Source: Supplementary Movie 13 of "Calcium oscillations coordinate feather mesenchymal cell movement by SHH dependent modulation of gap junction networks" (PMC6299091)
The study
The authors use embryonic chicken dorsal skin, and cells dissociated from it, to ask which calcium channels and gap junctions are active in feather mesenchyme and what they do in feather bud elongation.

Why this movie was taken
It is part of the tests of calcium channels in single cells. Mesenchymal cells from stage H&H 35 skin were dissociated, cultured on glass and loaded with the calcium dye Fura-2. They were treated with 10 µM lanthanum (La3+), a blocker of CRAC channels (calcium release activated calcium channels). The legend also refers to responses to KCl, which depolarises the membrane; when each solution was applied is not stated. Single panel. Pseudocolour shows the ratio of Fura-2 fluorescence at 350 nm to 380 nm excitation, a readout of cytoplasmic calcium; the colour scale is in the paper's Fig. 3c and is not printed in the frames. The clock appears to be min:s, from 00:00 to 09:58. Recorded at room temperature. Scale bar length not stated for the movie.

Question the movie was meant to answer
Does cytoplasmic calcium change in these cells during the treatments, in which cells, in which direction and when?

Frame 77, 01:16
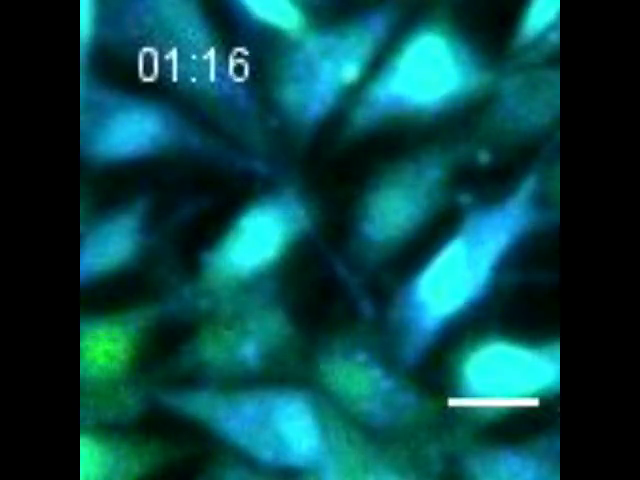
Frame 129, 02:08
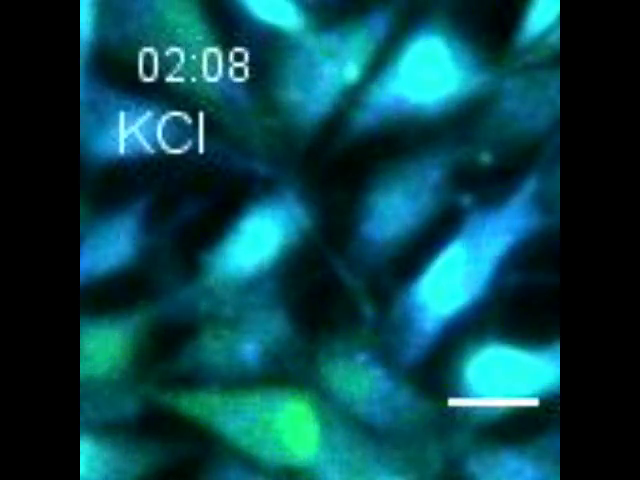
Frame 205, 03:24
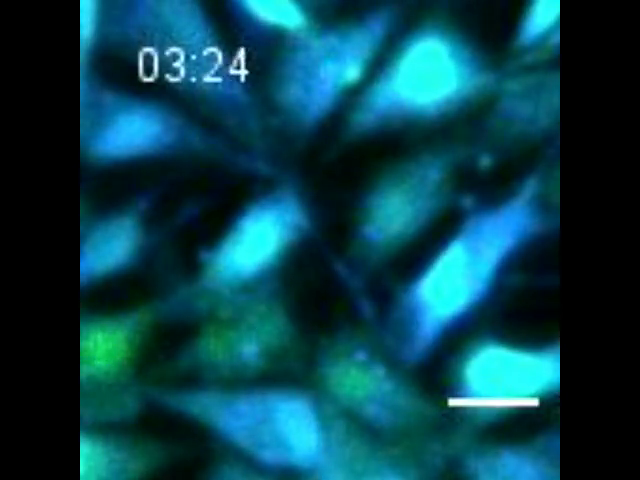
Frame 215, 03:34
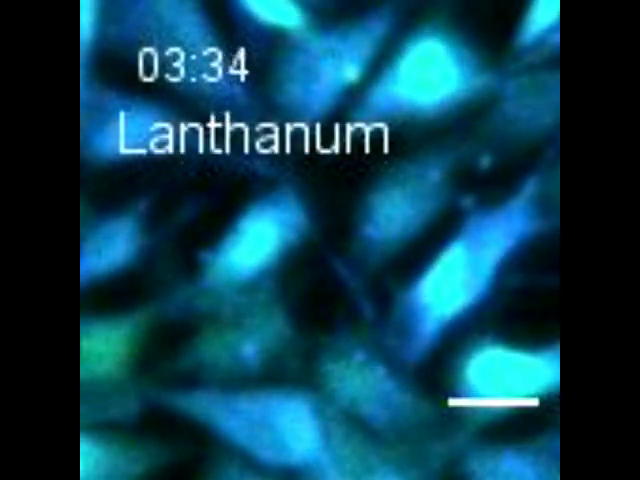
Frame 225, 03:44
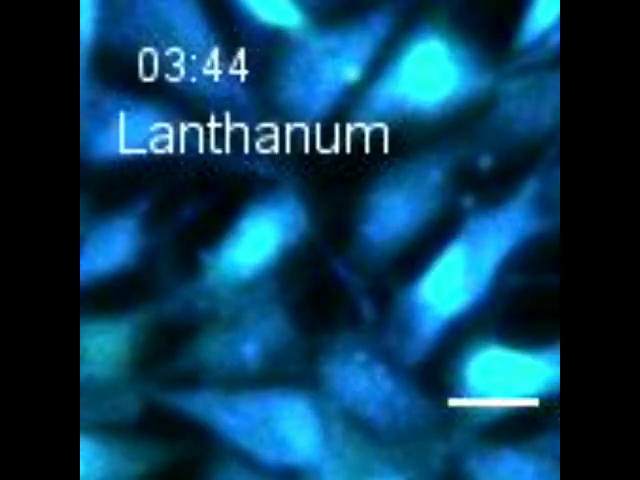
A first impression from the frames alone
KCl lowers calcium in some mesenchymal cells while raising it in their neighbours. Seen: within the same KCl pulse the triangular and flat upper left cells rise. The margin cell and the dim cell right of the oval one fall below their starting ratio by 02:08 and regain most of it by about 02:33. The fall repeats in the second pulse. Both falling cells are among those lowered most by La3+. Known: depolarisation weakens the electrical pull on calcium entering through voltage-independent channels such as Orai. Inference: these cells are set by tonic, voltage-independent entry and have few effective voltage-gated channels, so one depolarisation would carry opposite calcium signals in two cell classes. A bath or background effect in dim cells is the main alternative.

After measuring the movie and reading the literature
Potassium pulse lowers calcium in some cells
When cultured feather-skin cells are depolarised with potassium, calcium jumps in some cells but dips below its resting level in neighbouring ones; the movie does show this, and the authors already reported, counted and explained it.

What cannot be settled comes first. The movie holds pseudocolour only, so the 350 and 380 nm signals cannot be separated, and I found no osmotic control, zero-calcium test or Orai loss for the fall. The mechanism is inferred.

What is seen is clear for the first pulse. Raising potassium depolarises cells and usually lets calcium in through voltage-gated channels. The triangular and flat upper-left cells do that strongly. In the same seconds 7 of 12 measurable cells drop below their starting ratio, including the upper margin cell and the dim cell right of the oval, with troughs near frame 131 and partial recovery. Against a rough ruler from the published trace, the two named cells fall about 20%.

Several measurements went against the first reader. Both named cells rise briefly first, as do 10 of 12 cells. In the second pulse, after lanthanum, the response is mainly a rise; only 2 of 12 cells dip clearly, and weakly, although the detrended two are the named ones. Three of four dim gaps also fall, and sham onsets show that drift can mimic small falls in up to 4 of 12 cells. The first-pulse falls in the named cells, 18 to 24 degrees, are far larger.

Other movies support a cell response. In Movie 7, 6 to 9 of 13 cells undershoot at each of four pulses while 5 or 6 rise strongly. In Movie 12, nitrendipine removes strong rises (6-8 of 10 cells to 0 of 10), while 6 and 8 of 10 cells fall. A uniform bath artefact does not explain this. Slow perfusion gives the same fall, which addresses shear but not osmolarity or sodium.

Reduced driving force on tonic calcium entry remains the best explanation. Orai is less sure: the fall tracks the lanthanum drop, but not significantly once resting calcium is controlled (partial rho 0.32), and lanthanum is not selective.

The finding is not new. The paper calls the KCl-induced decreases surprising, counts 24 rising, 7 biphasic and 42 falling cells of 73, proposes that depolarisation shuts off inwardly rectifying CRAC influx, relates the fall to resting calcium, and defends it to a reviewer who suspected an artefact. The principle is established in T cells. What is left is that this movie's falling cells are not plotted, since Fig. 3c shows the rising triangle, and that the undershoot is weaker after lanthanum, an uncontrolled result from one movie. Score: low.

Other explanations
1. Background or bath artefact in dim cells (about 10%). For: 3 of 4 gaps fall in pulse 1 and 10 of 12 cells share an onset rise. Against: one gap rises strongly; falls are graded by cell; nitrendipine separates rises from falls; the authors' background-subtracted traces show the same fall.
2. Osmotic, Na+-replacement, shear or focus effect (about 15%). For: 100 mM KCl is a large change; no osmotic control found. Against: opposite signs in one field; slow perfusion gives the same fall (Fig. 3g, a check, and a review-file graph with three falling cells and one rising). Those address shear and focus, not osmolarity or sodium.
3. Extrusion or store uptake after a small VGCC rise (about 10%). For: both named cells rise first. Against: falls without a rise above 3 degrees in 3, 7, 2 and 5 of 13 Movie 7 cells, and in 8 and 8 of 10 under nitrendipine (flat baseline).
4. Another tonic channel, such as TRPC, rather than Orai: not separable here; La3+ hits both (established knowledge).

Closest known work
PMC6299091 (opened; source): same cells, stimulus, opposite signs and proposed mechanism. Left over: the falling cells of this movie are not plotted individually, and I found no per-cell comparison of KCl fall with La3+ drop; my version of it does not survive control for baseline.
PMC7781540 (opened at passages): Kv1.3 block depolarises T cells and reduces CRAC influx; same principle, different cells, no KCl pulse with opposite signs in neighbours.
PMC7084896 (opened at passages): K+ efflux maintains the driving force for Ca2+ entry in T cells; different phenomenon (oscillations).
PMC3932444 (opened at passages): STIM1 activates Orai and suppresses CaV1.2 and CaV3.1; a possible reason for cells leaning to one route; does not show the KCl fall.
PMC2725299 (not opened, abstract only): in cones Ca2+ influx was potentiated by hyperpolarisation; same direction of voltage dependence.

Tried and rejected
Uniform bath offset: gaps differ in sign, though 3 of 4 fall. Scoring bright cells: hue clipped. Purely falling response in the two named cells: rejected, both rise at frame 120. Robust repeat in pulse 2: rejected as stated, 2 of 12 cells. La3+ correlation as support for Orai: rejected, partial rho 0.32, not significant. My earlier 'falls in almost every cell' under nitrendipine: narrowed to 6 and 8 of 10 after detrending. Sham onsets show drift can give up to 4 of 12 small detrended falls. Raw 350/380 test impossible. Five searches on high-K+ falls found no closer case in titles and abstracts; a check returned the source paper.

